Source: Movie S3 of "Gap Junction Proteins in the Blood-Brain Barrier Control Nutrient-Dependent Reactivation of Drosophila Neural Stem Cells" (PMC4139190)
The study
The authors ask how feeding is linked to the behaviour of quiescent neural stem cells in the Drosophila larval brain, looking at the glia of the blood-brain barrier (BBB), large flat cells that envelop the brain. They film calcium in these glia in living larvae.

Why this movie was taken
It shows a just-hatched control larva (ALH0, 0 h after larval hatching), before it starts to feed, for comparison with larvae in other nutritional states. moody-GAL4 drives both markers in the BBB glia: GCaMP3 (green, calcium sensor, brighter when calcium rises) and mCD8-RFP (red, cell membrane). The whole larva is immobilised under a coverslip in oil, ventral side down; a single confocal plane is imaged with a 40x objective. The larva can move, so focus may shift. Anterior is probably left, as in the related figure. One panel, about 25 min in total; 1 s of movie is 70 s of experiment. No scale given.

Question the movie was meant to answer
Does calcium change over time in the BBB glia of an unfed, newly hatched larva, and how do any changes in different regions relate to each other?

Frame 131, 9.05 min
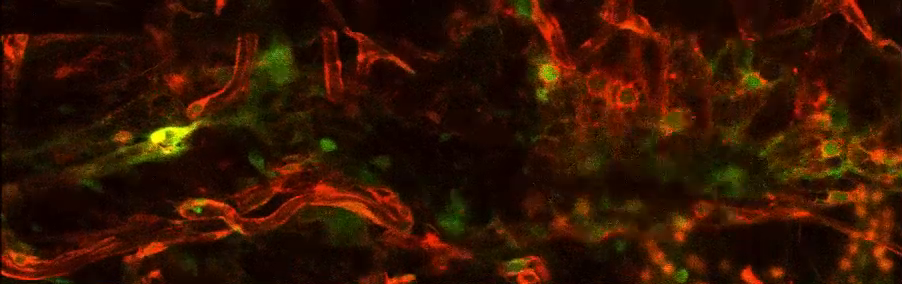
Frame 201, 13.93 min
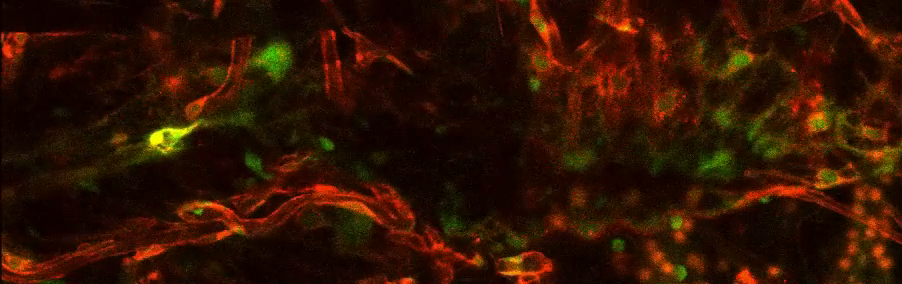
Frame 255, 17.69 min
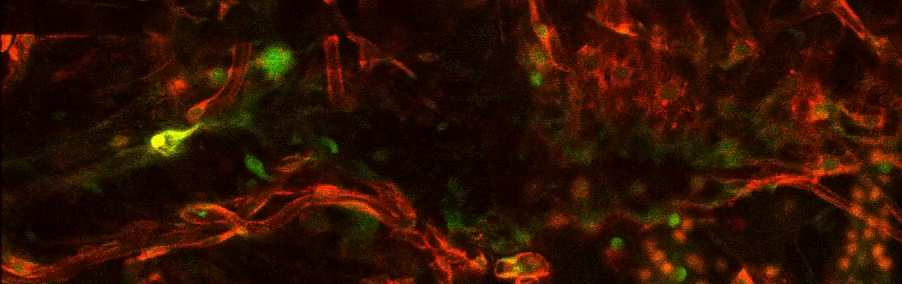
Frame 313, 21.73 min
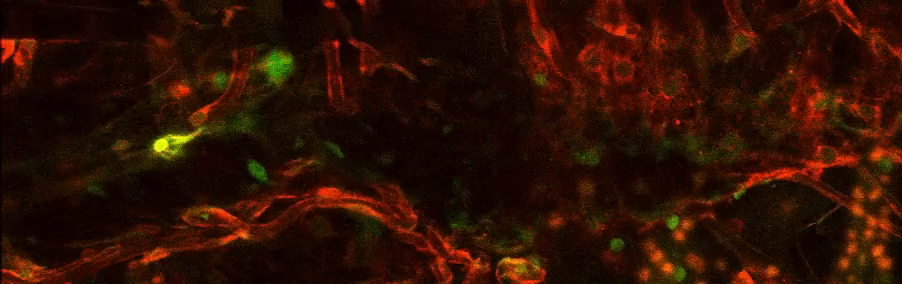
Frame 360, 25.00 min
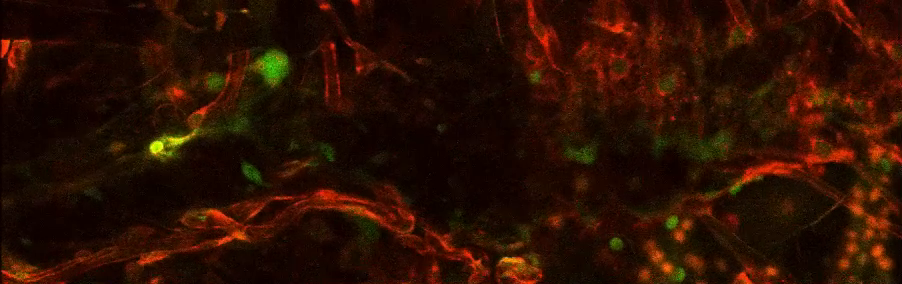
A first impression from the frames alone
Late slowing may be 2:1 dropout: strong tissue-wide pulses alternate with weak local ones on one gradually slowing clock. The notes describe a jump in interval after 13.4 min, from about 1.3 min to 2.4, 3.2 and 3.3 min. If the weak anterior or local rises are counted as beats, the jump largely disappears. The order is 13.4 full, 14.5 local, 15.8 full, 17.3 local, 19.0 full, 20.75 local, 22.35 full, about 24.5 local. The intervals are then about 1.1, 1.3, 1.5, 1.7, 1.75, 1.6 and 2.1 min, which roughly continue the earlier slowing from about 1.0 to 1.3 min. An anterior initiation site may keep cycling while every second beat fails to recruit the rest of the glia, as in 2:1 block or alternans in excitable tissue. That would move the defect from the oscillator to recruitment (coupling, refractoriness or excitability). Two caveats are strong: several weak events coincide with tissue movement, and an extra weak rise near 21.3 min does not fit.

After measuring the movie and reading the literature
One skipped brain-wide beat, not steady alternation
In one unfed fly larva whose brain-surface glia flash calcium together, one or at most two of the three long gaps late in the movie contain a small local flash near their middle, and the third does not, so steady alternation of large and small flashes is not shown.

What could not be shown comes first. Timing of the weak events is no closer to mid-interval than chance (n=5, p=0.14). No second unfed-larva movie exists to replicate it, no false-positive count with channels swapped was run, and no cause can be tested here.

Glia covering the brain of this newly hatched, unfed larva brighten together thirteen times. Intervals lengthen gently from about 1.04 to 1.25 min, then jump to 2.51, 3.20 and 3.27 min. The first reader proposed that an anterior clock kept slowing smoothly while every second beat failed to spread.

I aligned the movie on red and searched blind for green rises that red did not share. The search finds 397-494 blocks at each full beat. Between late beats, one of three long intervals has a clear mid-interval event: 61 mainly anterior blocks at 14.4-15.0 min, halfway through an interval twice its predecessor. That is what one failed beat would look like. In the second interval, the proposed 17.3 event is two: 17.06 (leftmost body) and 17.7 (anterior strip). They share one block, although 20 of the strip's 38 blocks also took part at 14.6, so a recurring anterior site is possible. In the third, the proposed 20.75 event yields two blocks; events fall near 20.0 and 21.3 instead. The 24.35 event has no following beat. Full beats do not alternate in area.

The authors' Fig 6A'' ROI B shows bumps at about 14.5, 17.8, 19.8 and 21.2 min, not at 17.3 or 20.75. The text says only that extent and frequency differ and coordination is partial. In Fig S6A one other unfed brain has enough beats to judge; it slows without a jump, though whole-plane traces hide local events. In fed Movie S1 the beat weakens and stops, with no local beat at the next expected time.

A rival emerged: all three late full beats, and the 14.55 event, accompany CNS shifts above 2 px, the only such shifts after 14 min. This is post hoc (circular-shift p=0.03), and in two of four cases anterior calcium rises before the largest shift. It remains a lead. Movement-associated waves are reported in wing discs (PMC4980486).

Seen: the interval jump and weak, irregular local events in one larva. Inferred: that 14.55 is a failed beat. Local spikes beside tissue-wide waves are known in gap-junction-coupled fly epithelia. Sustained 2:1 block is not supported; more unfed larvae, volumetric imaging and an independent movement record would decide.

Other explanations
1. Sustained 2:1 block on a gradually slowing clock. For: 14.55 at mid-interval; 17.06/17.7 straddle the next mid-interval and reuse 20 blocks. Against: nothing at 20.75 (2 blocks), an extra event at 21.3, phases p=0.14, last event untestable, no alternation of area. About 7%.

2. Local clock fixed at 1.0-1.3 min with 2:1 then 3:1 recruitment. For: 2.51, 3.20, 3.27 are near 2, 3, 3 cycles; the low anterior patch has bumps near 14.6, 18.04, 19.99, 21.31. Against: the ratio test keeps only 14.62 and 21.31, 17.0 is missing there, and cycle numbers were chosen after seeing the data. About 10%.

3. Movement gates late beats. For: 3 of 3 late full beats follow a CNS shift >2 px by about 8 s (measured to 20% rise); the only other shift >2 px after 14 min is at 14.55; random-time p=0.003 (CNS), 0.02 (trachea). Against: n=3, post hoc, stricter circular-shift p=0.03. In 2 of 4 cases (14.55, 18.73) anterior calcium already rises before the largest shift. Beats before 8 min show no link in CNS or trachea (p=0.52, 0.90); at 8-14 min CNS p=0.50 but trachea p=0.04 with a tiny effect (0.55 against 0.48 px). Direction unresolved. About 20%, compatible with the main reading.

4. Weak events are only motion or focus. For: 14.55, 21.3 and 24.35-24.8 coincide with movement. Against: 17.06 and 17.7 do not; the authors' ratio trace shows bumps near 14.5, 17.8, 19.8 and 21.2. About 15%.

5. Photobleaching or light stress slows the beat. RFP falls, beats stay large; not testable.

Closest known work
Nearest: PMC4139190 (opened), the source; it plots the same local bumps and late long intervals without comment. Left as new: only the reading of 14.55 as a failed beat, unproven.
PMC8601605 (opened, passages): wing disc; initiator and standby cells joined by gap junctions give local spikes, limited transients or full waves depending on standby excitability. Same: local events that fail to recruit. Differs: tissue; no beat-by-beat dropout in the passages read.
PMC5317010 (opened, passages): wing disc; fewer waves reach the hinge than start in the pouch; stochastic and refractory features. Differs: tissue, slower waves; no alternation in the passages read.
PMC4980486 (opened, passages): Inx2/IP3R waves in wing discs after mechanical stress, sometimes after strong larval movements; relevant to rival 3. Differs: tissue, minutes-long waves.
PMC5743929 (search listing only): beta-cell waves with heterogeneous coupling. Searches for alternans or 2:1 block returned cardiac or unrelated papers.

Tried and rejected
Keyframe artefact (keyframes inferred every 30 frames): frames 211 and 271 lie near events, but the 14.5 event starts at frame 209 and is in the authors' plot. Frame 241 (16.71 min) coincides with a blip in the leftmost body that should not be trusted; 301 and 331 carry no local event. Duplicate frames: none. Consistent anterior initiation: in the x=550-610 band anterior lead is about 4-5 s at 13.4 and 19.1 min, weak or absent at the other four beats; the leftmost body leads 5 of 6 beats by 10-17 s, which favours an anterior start, but it has few qualifying blocks and flickers independently. Movie S1 frame-87 'local beat': moving structure, also in red.

